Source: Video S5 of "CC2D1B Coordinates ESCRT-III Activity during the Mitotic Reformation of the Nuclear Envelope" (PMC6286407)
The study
The authors study CC2D1B, a protein with four DM14 domains that bind ESCRT-III proteins and a C-terminal C2 domain predicted to bind membrane lipids. They ask what it does when the nuclear envelope re-forms after mitosis in cultured human cells.

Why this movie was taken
It tests the C2 domain. The cells are human HCT116 cells with the CC2D1B gene deleted by CRISPR/Cas9, stably expressing either GFP-CC2D1B wild type (label "Wt") or a triple mutant (label "C2M"; R721A, K734A, K736A) designed to disrupt the putative phosphoinositide-binding site. The grey signal is the GFP fusion; chromatin, membrane and microtubules carry no marker of their own. The two conditions play one after the other, not side by side: Wt first, then C2M from about 5 s of playback. Dividing cells were filmed live by spinning disk confocal microscopy (100x objective), one image every 15 s. No clock or scale bar is seen in the first and last frames.

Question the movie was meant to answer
Where is GFP-CC2D1B in the cell as division proceeds, does this change over time, and is it the same or different for the wild type and the C2 mutant?

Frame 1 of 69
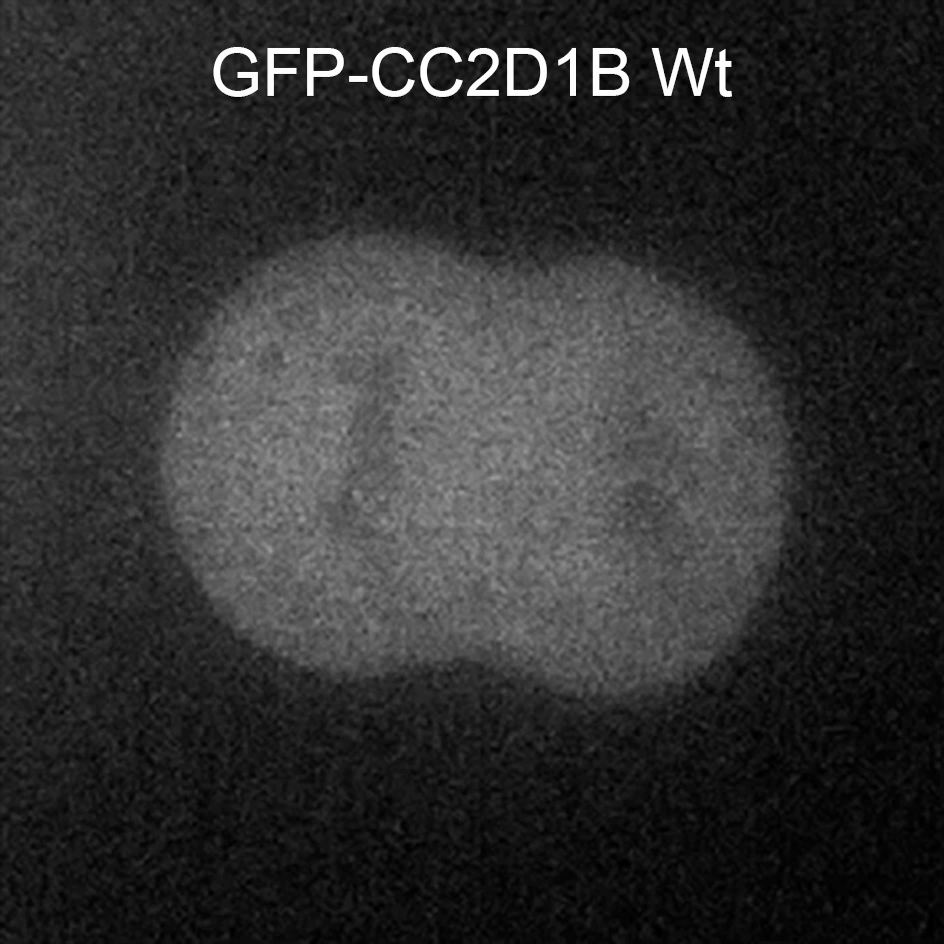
This human HCT116 cell is in late anaphase: its sister chromosome sets have separated and the cortex between them has begun to furrow, giving the cell a shallow waist. Chromatin carries no marker, but the two chromosome masses can be inferred as paired zones that largely exclude GFP-CC2D1B, one a bar lying across the division axis, the other more diffuse, probably tilted or partly out of focus.

In the next few minutes a cell like this normally rebuilds its nuclei. ER-derived membrane spreads over each chromatin disc, and where spindle microtubules still pierce the sheet, ESCRT-III polymers (including CHMP7 and CHMP4B) assemble to seal the holes, while spastin and VPS4 help clear microtubules and remodel the polymer. CC2D1B can bind ESCRT-III through its DM14 domains, so it could influence where or when those polymers form; its C2 domain might bring it to membrane. The cell lacks endogenous CC2D1B, so the tagged wild-type protein acts without untagged competitor, and the C2 mutant will test whether the putative lipid-binding site matters for placement.

For now, wild-type protein fills the cytoplasm almost evenly, with no visible enrichment around either chromosome mass, in the midzone or at the cortex. Most of it therefore appears soluble, though a small membrane-bound pool could be hidden in that bright background.

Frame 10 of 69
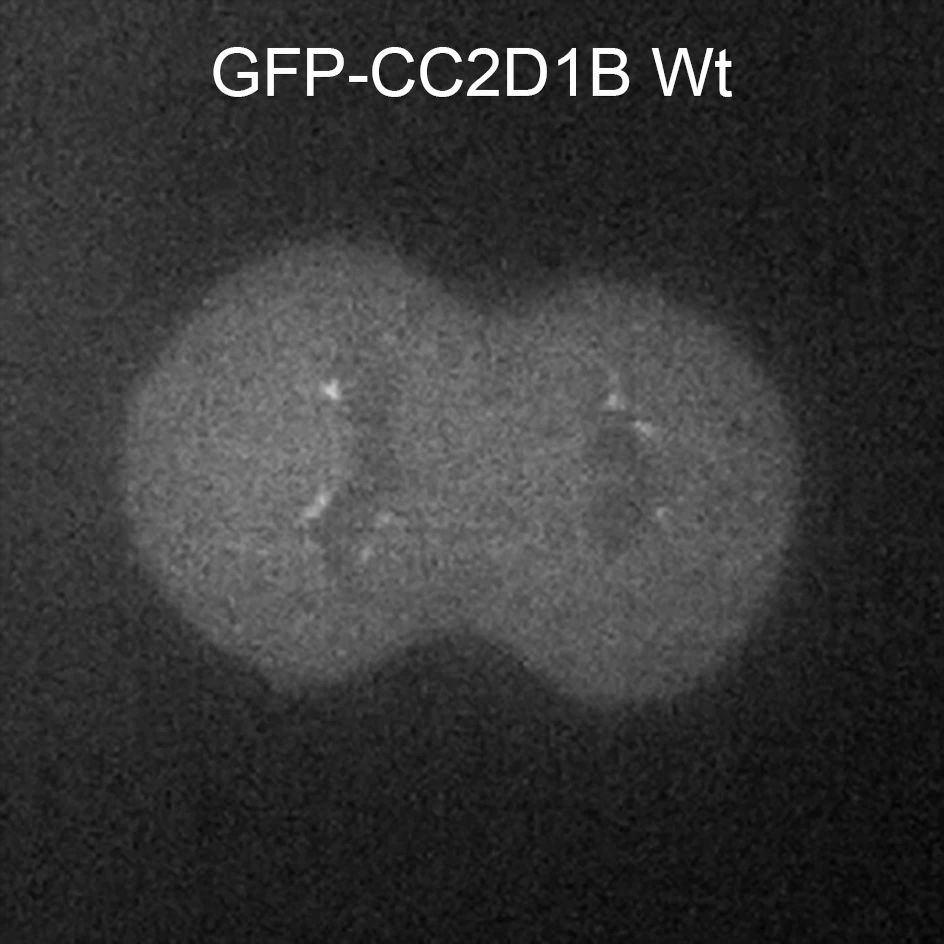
Wild-type CC2D1B has begun to leave the soluble pool and gather at the edges of both chromosome sets, where the nuclear envelope should be re-forming. One focus forms first, on the pole-facing side of one chromosome set, flickers, then brightens. Foci next appear around the sister set, and finally a short streak forms lower on the first set's pole-facing side. A few weaker foci lie on its furrow-facing side, so recruitment is patchy rather than a continuous rim.

Meanwhile the furrow deepens, placing this about two minutes further into mitotic exit if each movie frame is one 15 s exposure. Recruitment to both sets within about a minute fits a shared cue, probably falling CDK1 activity, plus local sites that become available one by one. Those sites could be ER membrane reaching chromatin, bound through the C2 domain, or ESCRT-III, bound through DM14 domains; without markers for either, nearby vesicles also remain possible. The cytoplasm stays bright, so most of the protein is still soluble.

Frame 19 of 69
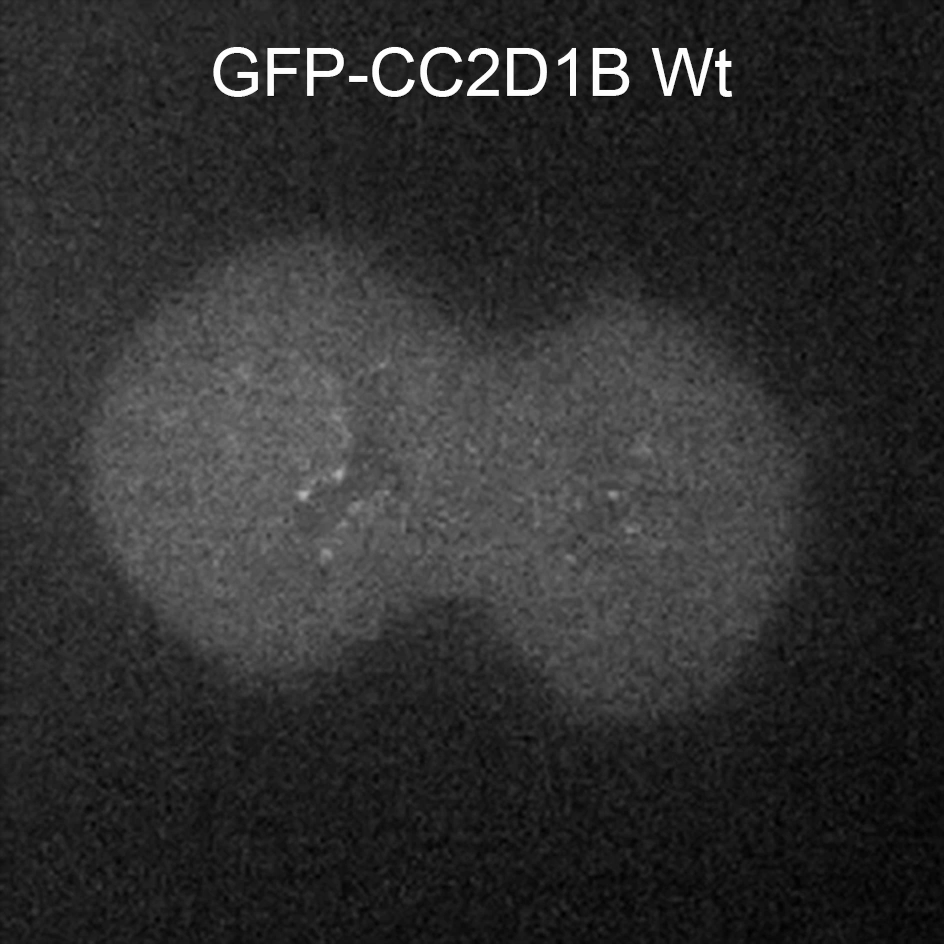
Wild-type CC2D1B recruitment climbs to its strongest level and only then begins to fall. Foci brighten and spread over both chromosome sets until about 3.75 min if each frame is one exposure; by the end the bound signal has lost roughly 45% of that peak. On the first set the original pole-facing focus grows downward into an arc that nearly joins the lower streak, with weaker foci along the furrow-facing edge. At the sister set an early streak fades, a pole-facing focus brightens, then one flares briefly on the furrow-facing side, so individual sites gain and lose protein within about a minute under a longer overall rise.

In other work, CHMP7 assembles at the re-forming envelope for only about 3 to 4 min (PMC8324300), so brief residence fits the ESCRT-III programme. Loss of CC2D1B need not mean that a hole has sealed, however: the study reports that CC2D1B leaves about 5 min before CHMP4B, so departure more likely marks the end of an early step.

The cytoplasm dims by only about a sixth, too little to explain the fading sites by bleaching. One focus near the cortex, away from chromatin, lasts a couple of frames, so a few spots may be vesicles; most stay at the chromatin edge. The furrow narrows by roughly another fifth.

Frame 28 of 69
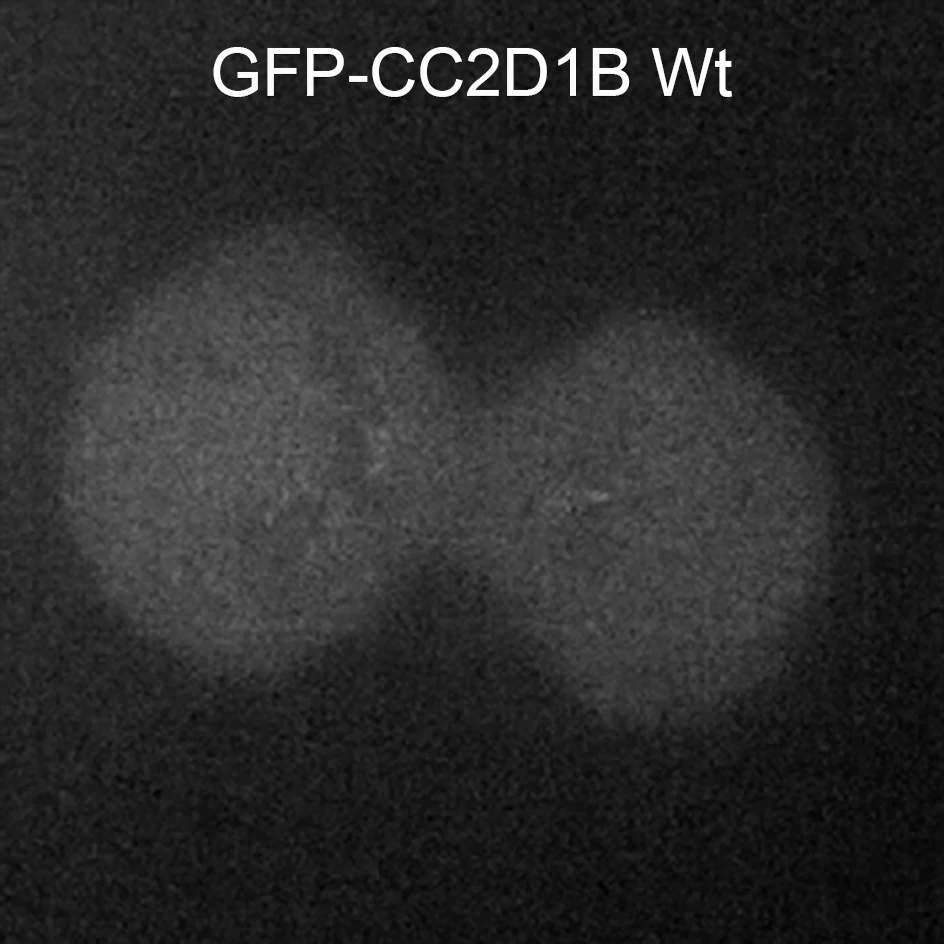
Wild-type CC2D1B stays on both chromosome sets for another minute or so, then largely leaves them. The arc on the first set's pole-facing side persists and breaks into a beaded line, while a sister-set focus flares and weakens. Bound signal holds near two thirds of its earlier peak, then falls by about 70% in less than a minute if each frame is one exposure. The line is replaced by small foci, and what remains lies mainly on the first set's furrow-facing side, plus a short streak at the sister set.

A line of beads suggests many neighbouring sites on one stretch of envelope, possibly holes where spindle microtubules cross it. In other work, however, CHMP7 still assembles and disassembles normally without microtubules (PMC8324300), so membrane and ESCRT-III assembly could set the sites instead. The steep loss fits coordinated release, though drift out of the focal plane could contribute. The soluble pool dims by only about a sixth, too little for bleaching to explain it.

Meanwhile the furrow narrows the bridge by about a quarter to a third, so most of this recruitment ends before the daughters separate.

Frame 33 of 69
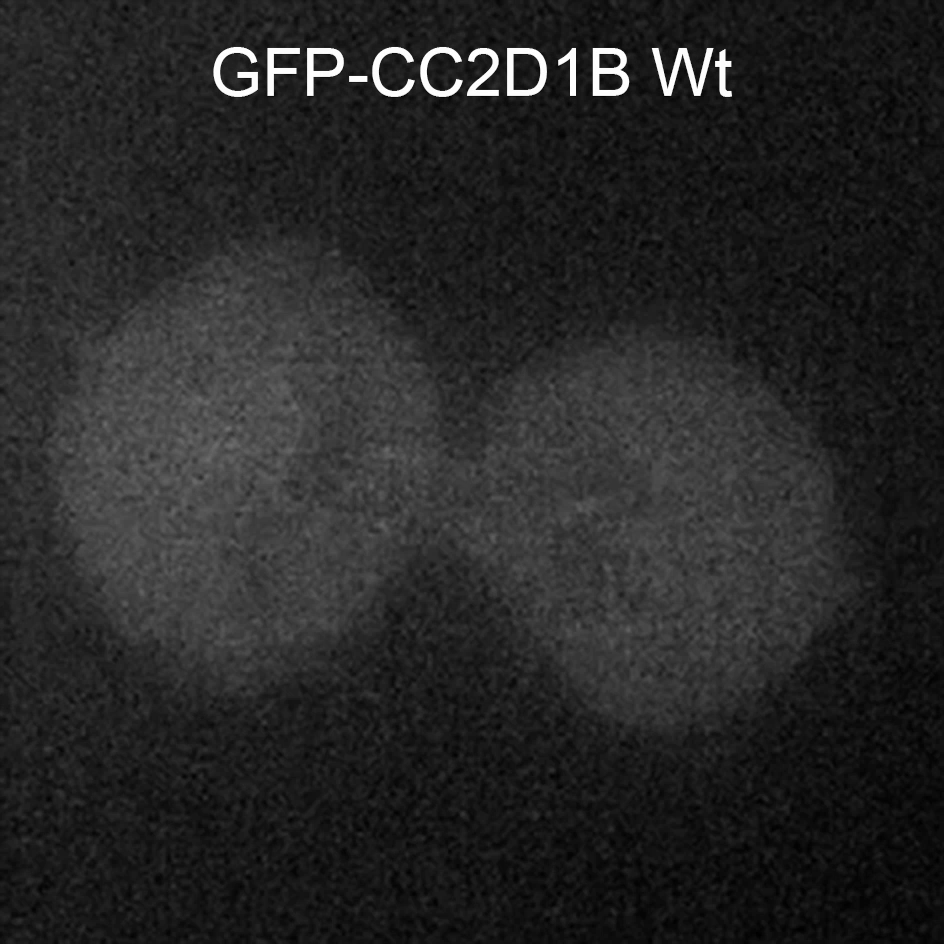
Wild-type CC2D1B finishes leaving the chromatin surface, site by site rather than all at once. On the first chromosome set's furrow-facing side, a patch tightens into a focus that lasts about 45 s if each frame is one exposure, while a few weaker foci flash elsewhere around that set; together they lift the bound signal briefly, to less than half its peak. By the end these are gone. The sister-set streak persists almost as long, then fades to a faint patch.

Late, scattered flashes suggest a few remaining sites recruiting and releasing the protein independently. Whether their holes are sealed is not visible, and the study reports that CHMP4B outlasts CC2D1B by about 5 min, so sealing may well finish later. The soluble pool stays visible and dims only slightly, so bleaching alone is a poor explanation, though small focus changes could hide individual spots. The chromatin zone of the first set still excludes the protein, but this cannot show whether its envelope is sealed.

The furrow narrows the remaining bridge by only about a tenth to a sixth, without clear CC2D1B enrichment there, so the recruitment seen here tracks the chromatin surface rather than the closing furrow.

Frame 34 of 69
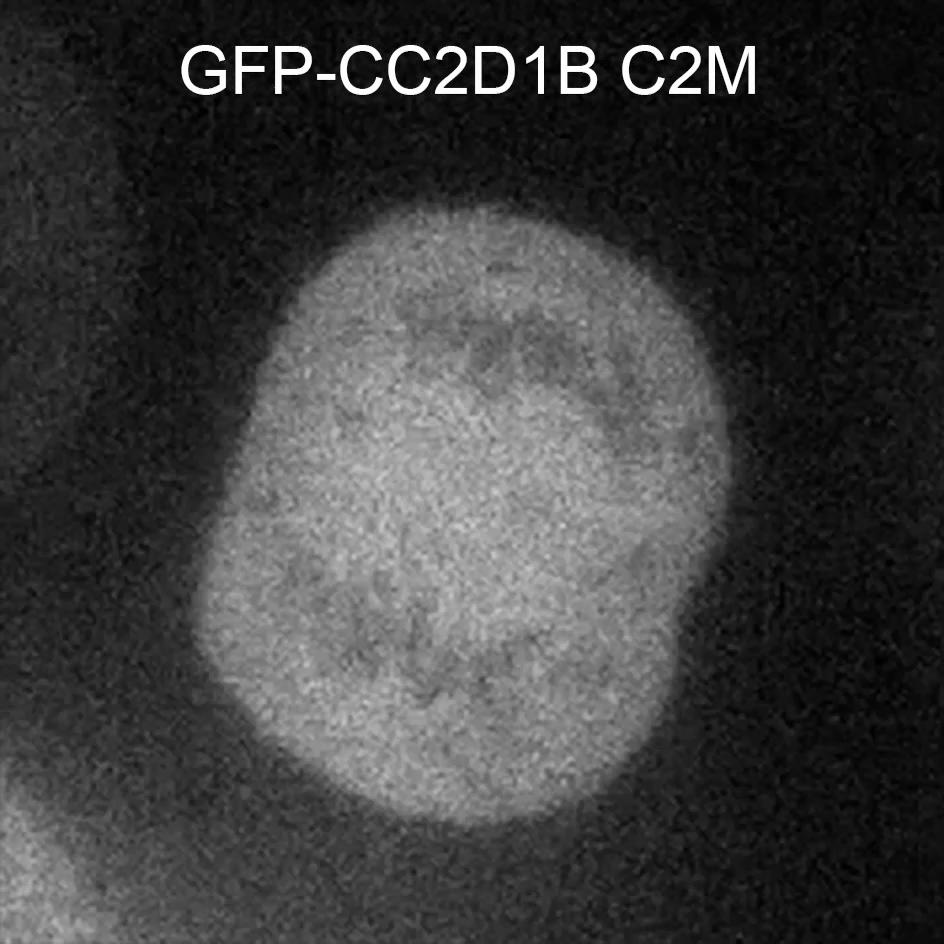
A different dividing cell now carries the C2 mutant, so this is a restart in mitosis, not a continuation of the wild-type division. It is in anaphase: two curved bands that partly exclude GFP-CC2D1B C2M mark the separated chromosome sets, and the cortex between them is only slightly indented. The furrow is shallower than when the wild-type sequence began, so this cell is probably a little earlier in mitotic exit.

The mutant fills the cytoplasm, with no foci or rim along either chromosome set. The region between the sets is somewhat brighter, probably because the cell is thicker there or has fewer organelles excluding the protein. Since wild type was also diffuse before its furrow deepened, this says nothing yet about the mutation.

The test comes over the next few minutes. The mutant keeps its DM14 domains, so if ESCRT-III binding is enough, foci should still appear around chromatin; if the lipid-binding site is needed, it should stay soluble. The mutant's brighter soluble pool, from higher expression or display scaling, could hide weak foci.

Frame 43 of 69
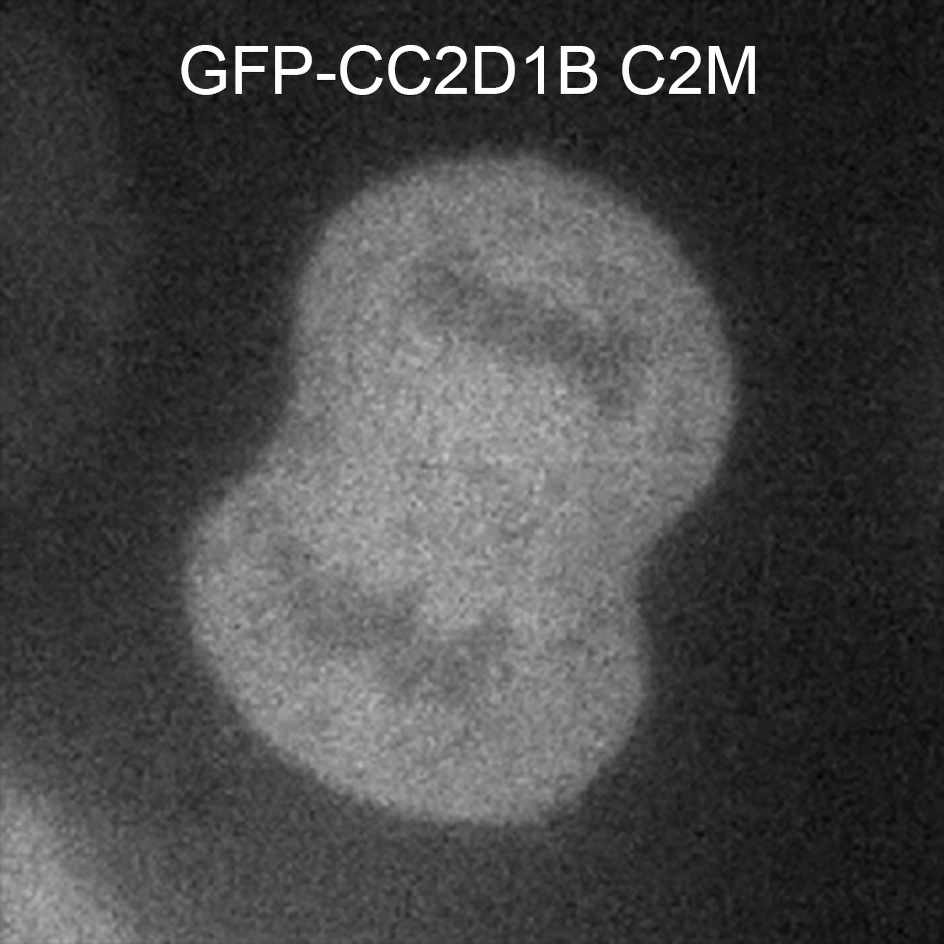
The mutant cell moves through late anaphase, but C2M stays soluble and does not gather at either chromosome set. The cell lengthens and its furrow narrows the waist by roughly a fifth, steadily and on both sides. The first chromosome set tightens from a ragged curve into a cleaner, denser band, probably because its chromosomes are packing into a compact disc, though a slight focus change could also sharpen it. Neither disc gains a focus or streak that stands out from the grain and persists.

About as many frames after its start, wild-type CC2D1B already had foci around both sets, but counting frames is misleading here. This cell's furrow has only now reached the width at which the wild-type cell gained its first focus, so by that measure the recruitment window is just opening. The missing foci are therefore at most a weak hint that the lipid-binding site is needed and that intact DM14 domains are not enough. The bright soluble pool could also mask weak foci. Furrowing does show that mitotic exit is proceeding, so a general arrest does not explain their absence.

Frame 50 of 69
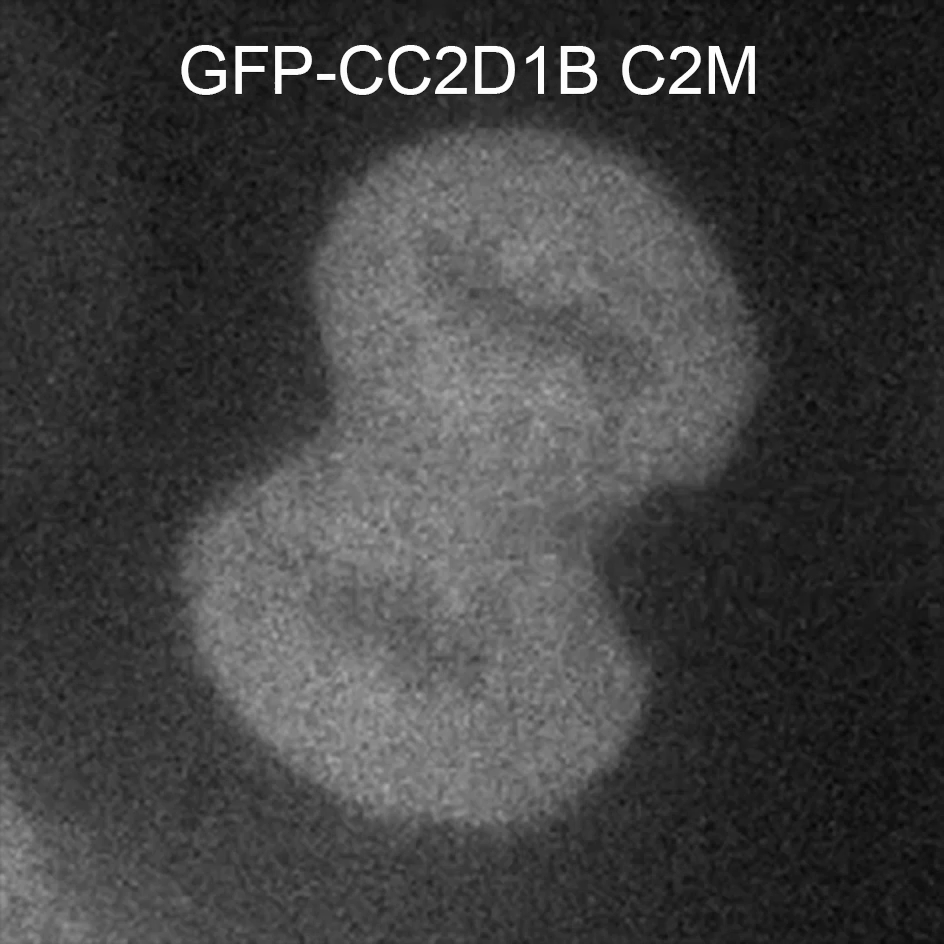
C2M stays soluble as cytokinesis advances, and this strengthens the case that the C2 site is needed for recruitment. The furrow narrows the waist by roughly another quarter, yet neither chromosome disc gains a focus, streak or beaded line that persists. A broad, slightly brighter area in the pole-facing hollow of the first disc is no brighter than cytoplasm elsewhere, so it is probably cytoplasm in that hollow rather than envelope recruitment.

By a similar number of frames, wild-type protein had been cycling on and off both sets. Intact DM14 domains therefore seem insufficient for visible recruitment here, perhaps because CC2D1B must contact membrane before, or together with, ESCRT-III. Misfolding of the mutant domain could have the same effect.

The soluble pool dims, probably partly by bleaching, so masking by a bright background becomes less convincing. The discs also lose contrast by the end, consistent with slight focus drift, so weak foci could still be missed.

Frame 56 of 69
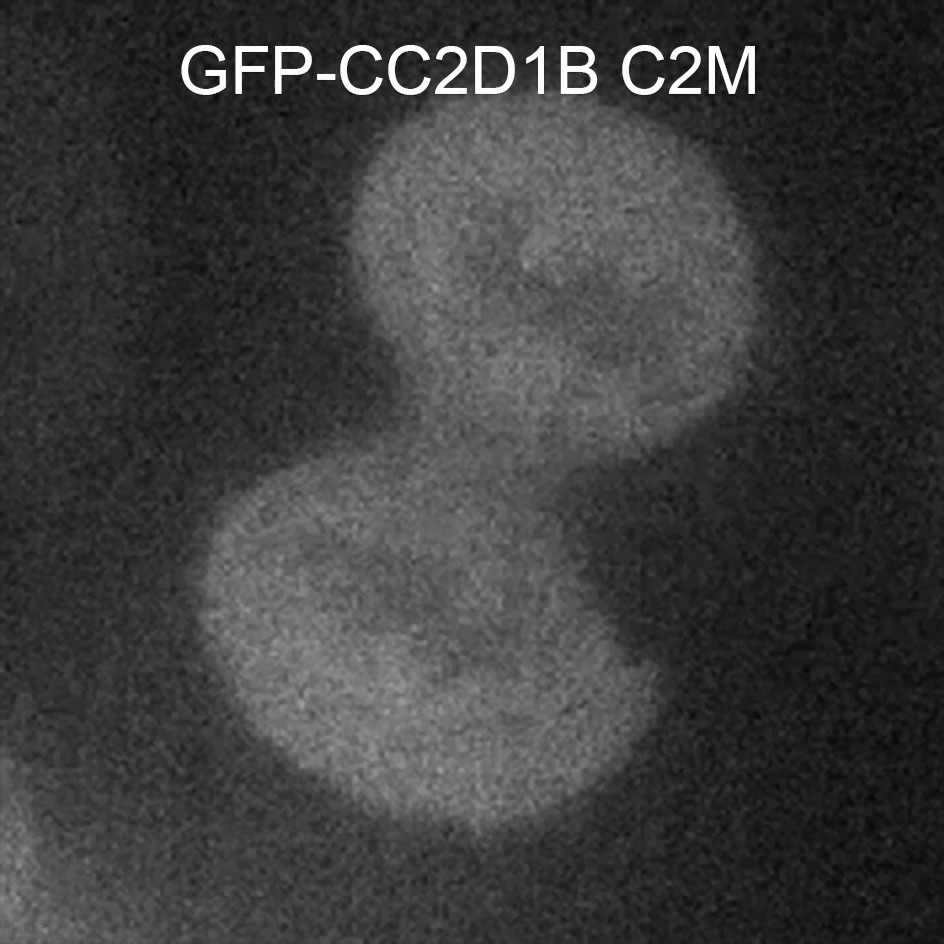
C2M stays largely soluble while the cell pinches its bridge down by roughly another third and the daughter around the first chromosome set rounds up. Neither set gains a persistent focus, streak or beaded line. A small brighter patch in the pole-facing hollow of the first set stands out slightly more by the end, but it is broad, faint and close to cytoplasmic brightness. It is probably cytoplasm cupped by the curved chromatin near the centrosome, though weak residual recruitment there cannot be excluded.

Judged by its furrow, this cell has now passed the stages at which wild-type protein was most abundant at chromatin and formed its bead line, and it is as constricted as the wild-type cell was when most foci had gone. The idea that the recruitment window still lies ahead therefore weakens. Furrowing and envelope sealing need not keep the same pace in two cells, however.

The first chromatin zone becomes broader and less distinct, consistent with early nuclear expansion, but also with tilt or focus drift. Nothing here shows whether its envelope has sealed.

